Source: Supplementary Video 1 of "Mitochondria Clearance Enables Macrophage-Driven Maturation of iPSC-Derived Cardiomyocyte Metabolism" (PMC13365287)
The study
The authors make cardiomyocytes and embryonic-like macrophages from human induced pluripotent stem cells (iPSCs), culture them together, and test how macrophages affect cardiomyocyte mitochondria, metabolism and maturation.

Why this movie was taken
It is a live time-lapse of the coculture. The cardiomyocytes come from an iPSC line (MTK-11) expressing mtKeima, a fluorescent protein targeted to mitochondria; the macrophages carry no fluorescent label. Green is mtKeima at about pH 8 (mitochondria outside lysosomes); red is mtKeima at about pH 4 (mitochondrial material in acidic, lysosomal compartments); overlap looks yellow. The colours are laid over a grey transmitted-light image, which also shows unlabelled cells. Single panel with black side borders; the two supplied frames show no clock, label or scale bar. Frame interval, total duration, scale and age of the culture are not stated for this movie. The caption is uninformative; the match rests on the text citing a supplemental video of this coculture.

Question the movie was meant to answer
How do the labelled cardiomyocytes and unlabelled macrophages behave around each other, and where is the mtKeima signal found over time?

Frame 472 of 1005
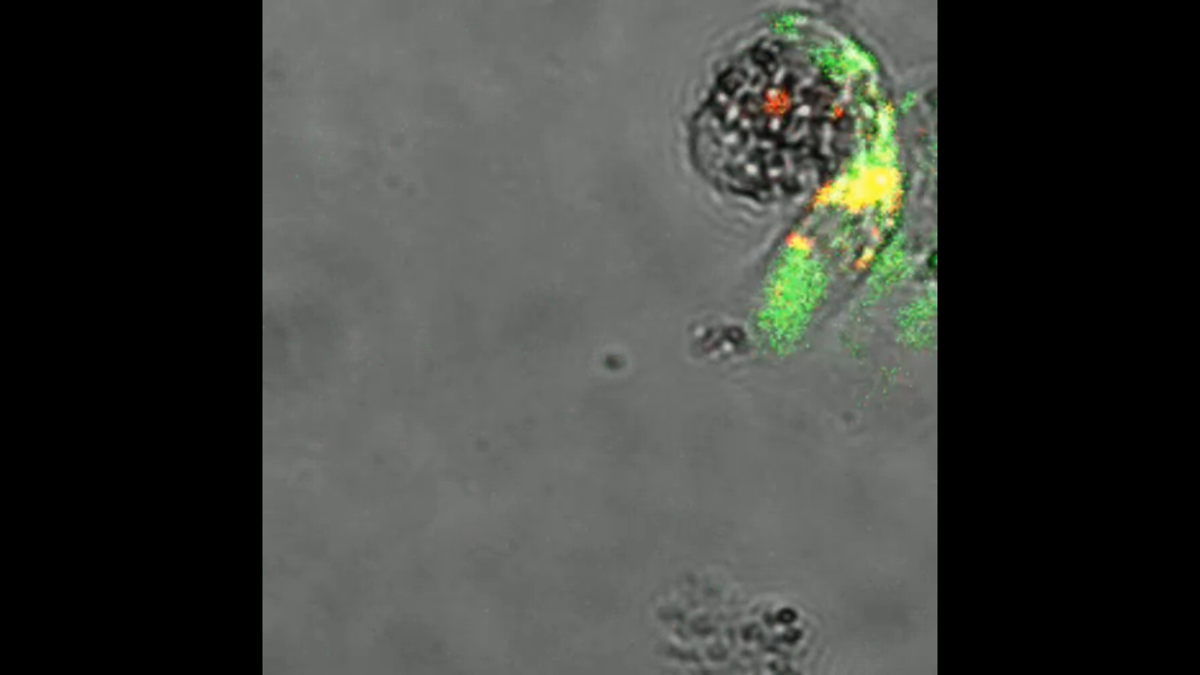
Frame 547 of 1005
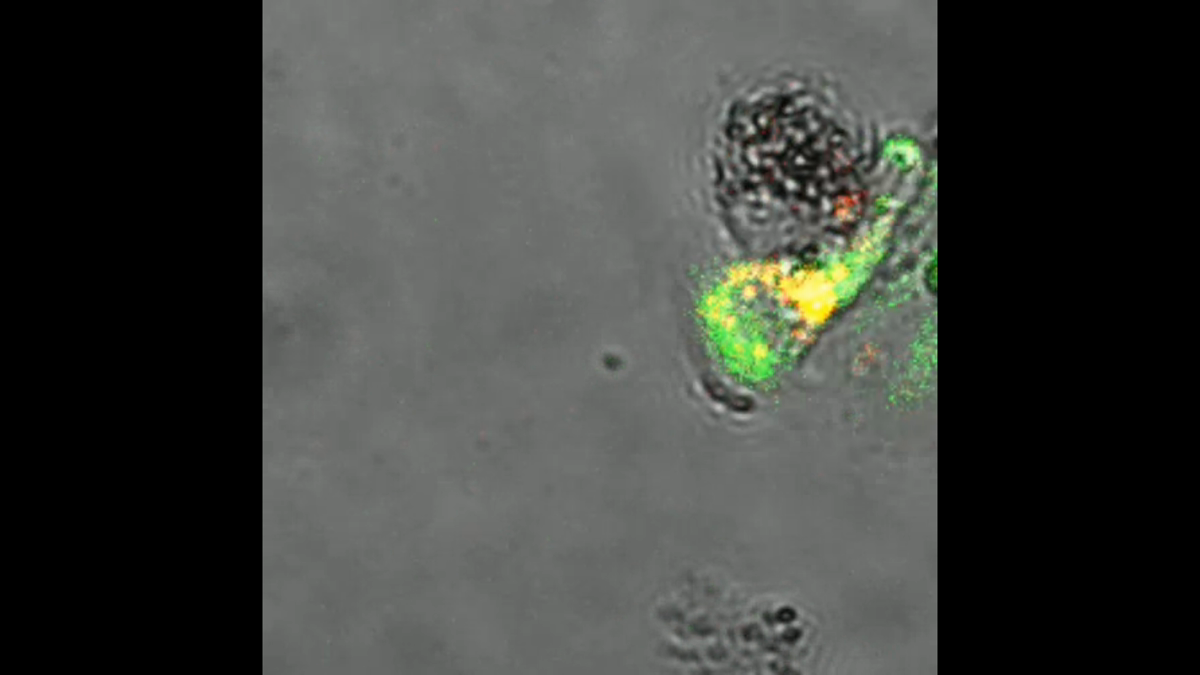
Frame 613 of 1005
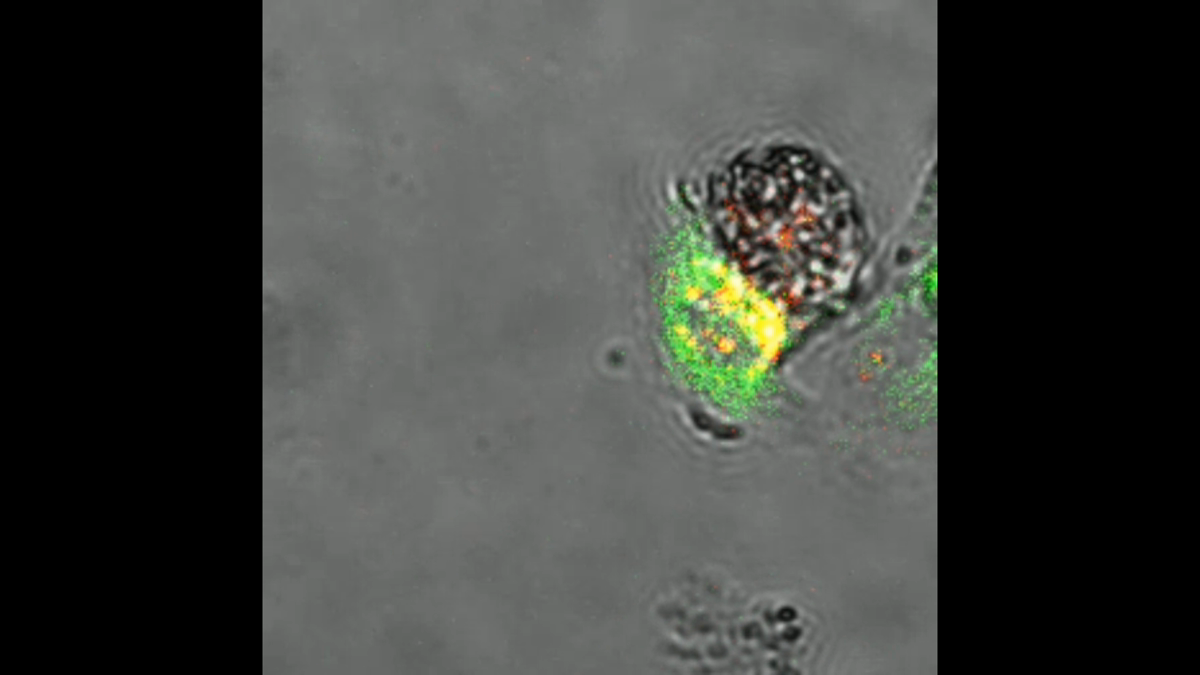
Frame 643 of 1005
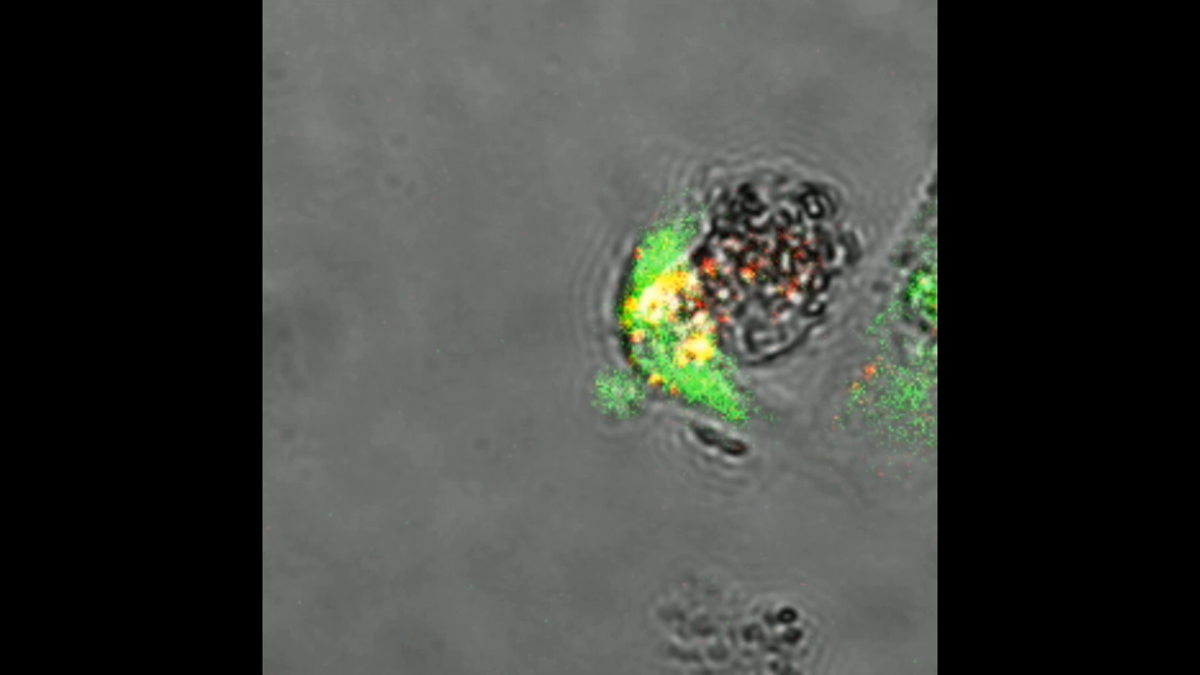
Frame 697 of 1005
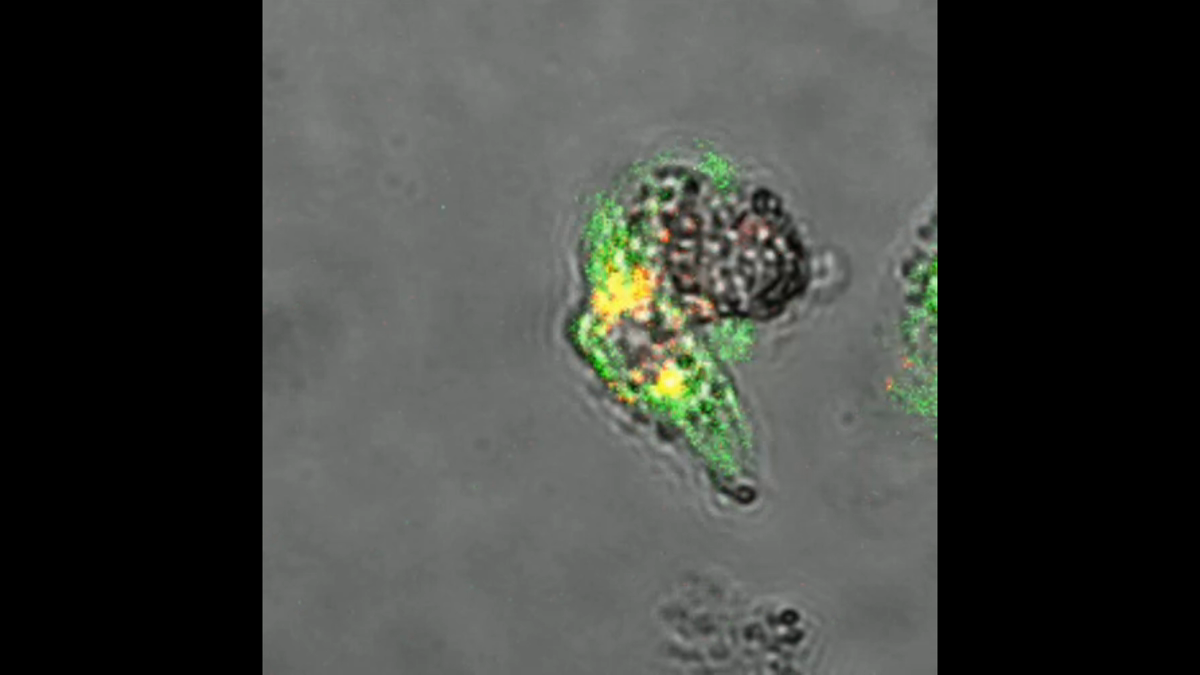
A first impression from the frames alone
The macrophage's acidic load changes abruptly from one compact deposit to many scattered spots, soon after a large contact event. Seen: from 256 to about 511 most acidic mtKeima in the macrophage is one compact spot. After the mixed bulge at the border (527-541), a chain and then scattered spots fill the cell, with more than twice the total signal by the earlier note's measurement, and this state lasts to 1003. Inference: fission of one lysosome would redistribute signal but not raise its total, so a burst of uptake, delayed acidification of faint neutral cargo, or a focus change must contribute. The order suggests that contact may transfer several fragments that become detectable only once acidified and concentrated.

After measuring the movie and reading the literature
Macrophage's acidic mitochondrial signal rises and scatters
In the one macrophage filmed, the acidic signal from heart-cell mitochondria rose three- to four-fold over about 15 images and spread from at most a few spots to about six, then stayed that way, but the movie cannot show why or that one contact caused it.

This is one macrophage, filmed once, in one plane. No 3D total, lysosome marker or macrophage-only control exists, so whether its total load rose cannot be tested. What can be seen is that the acidic mitochondrial signal in the plane increases, scatters and stays so.

The file contains 184 distinct images, each shown for about five frames. I outlined the macrophage in all of them. At 257-511 it shows no to three acidic spots per image; from 587 about six. Summed signal rises 3.0- to 4.3-fold depending on how much border is excluded. With the narrowest exclusion, 84 of 84 later images exceed the earlier maximum; with the widest, 80% do.

The first reader's timing does not hold. The change is a ramp of 15-19 images with its best single step at 571; images at 527-551 overlap the earlier range. The orange bulge of 527-531 remains joined to the cardiomyocyte while visible and has drawn back or left the plane by 541. The later chain is better traced to the old deposit, already at the macrophage's right edge at 517-537. That deposit keeps about the same intensity, so its division does not easily account for the added signal. There I agree with the reader. I do not find that the bulge delivered the cargo.

A change of plane is the chief rival. Against it, the macrophage's texture and outline area are unchanged up to 800, and 94% of 18 later images matched on both still exceed the earlier maximum. The cardiomyocyte's red-to-green ratio is in its earlier range in 42 of 43 images at 587-800. Other measurements favour the rival. A red patch appears in the neighbouring cell between 531 and 557. Pure-red pixels outside the macrophage rise about 1.5-fold. Later totals vary with the macrophage's outline area. The early deposit flickers in and out of view. I put real accumulation at about even odds.

The source paper reports transfer and acidification from this same movie, illustrated only from the early circled frames. Its mtKeima plots are well averages over days. Uptake of cardiomyocyte mitochondria by macrophages, contact-dependent sampling of living cells and dispersal of phagosome-derived vesicles are known. What remains new is the time course in one cell. Confocal stacks of several pairs, with macrophages alone, would settle it.

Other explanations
1. Plane or shape change exposing existing acidic vesicles (about 25%). For: single plane; the earlier deposit flickers; shape changes at 537-561; the neighbour's patch and more red outside the macrophage coincide; later totals vary with outline area. Against: unchanged texture and area, matched-image test, about 80 images' persistence.
2. Fission or phagosome resolution of the old deposit alone (about 10%). For: it stretches and doubles at 541-561; dispersal over hours is established (PMC7984381). Against: in-plane total rises 3- to 4-fold. Not excluded without a 3D total.
3. Cardiomyocyte above or below the macrophage (about 7%). For: the cells wrap each other; green in the mask rises slightly. Against: spots are red and spread over the whole body.
4. Discrete burst delivered by the 527-541 contact (about 5%). For: order, and a small red ball inside at 537. Against: about 8 images to a sustained rise; the bulge retracts or leaves view.
5. Autofluorescence or display scaling (about 3%). For: no macrophage-only control. Against: flat background, rise within about 15 images.

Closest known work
Nearest: PMC13365287 (opened, source): same movie and cell; reports transfer and acidification of single spots. Left as new: the later rise and scattering in that one cell.
PMC11157114 (opened, passages; review): cardiomyocyte mitochondria in exophers or vesicles are taken up and degraded by cardiac macrophages. Same process; no per-cell time course in the passages read. The primary Cell 2020 paper was not opened.
PMC13253326 (opened, passages): contact-dependent, trogocytosis-like sampling of living cells, imaged live; different cargo (cytosolic ZsGreen), poorly delivered to lysosomes.
PMC7984381 (opened, passages; review): late phagosomes divide and disperse vesicles over at least 3-8 h; matches scattering, not a rising total.
PMC10439183 (abstract only): lysosomal inhibition increases secretion of mitochondria in large vesicles.

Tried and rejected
Thresholded R-G totals were unstable because the deposit leaves threshold or plane; unthresholded R-B sums with three margins used instead. Neighbour R/G from connected regions merges with the main cardiomyocyte; a fixed box replaced it. Debris after about 820 is disturbed and no focus reference. An abrupt step at 527-541 was rejected. A lasting rise in cardiomyocyte R/G large enough to explain the change was not found.

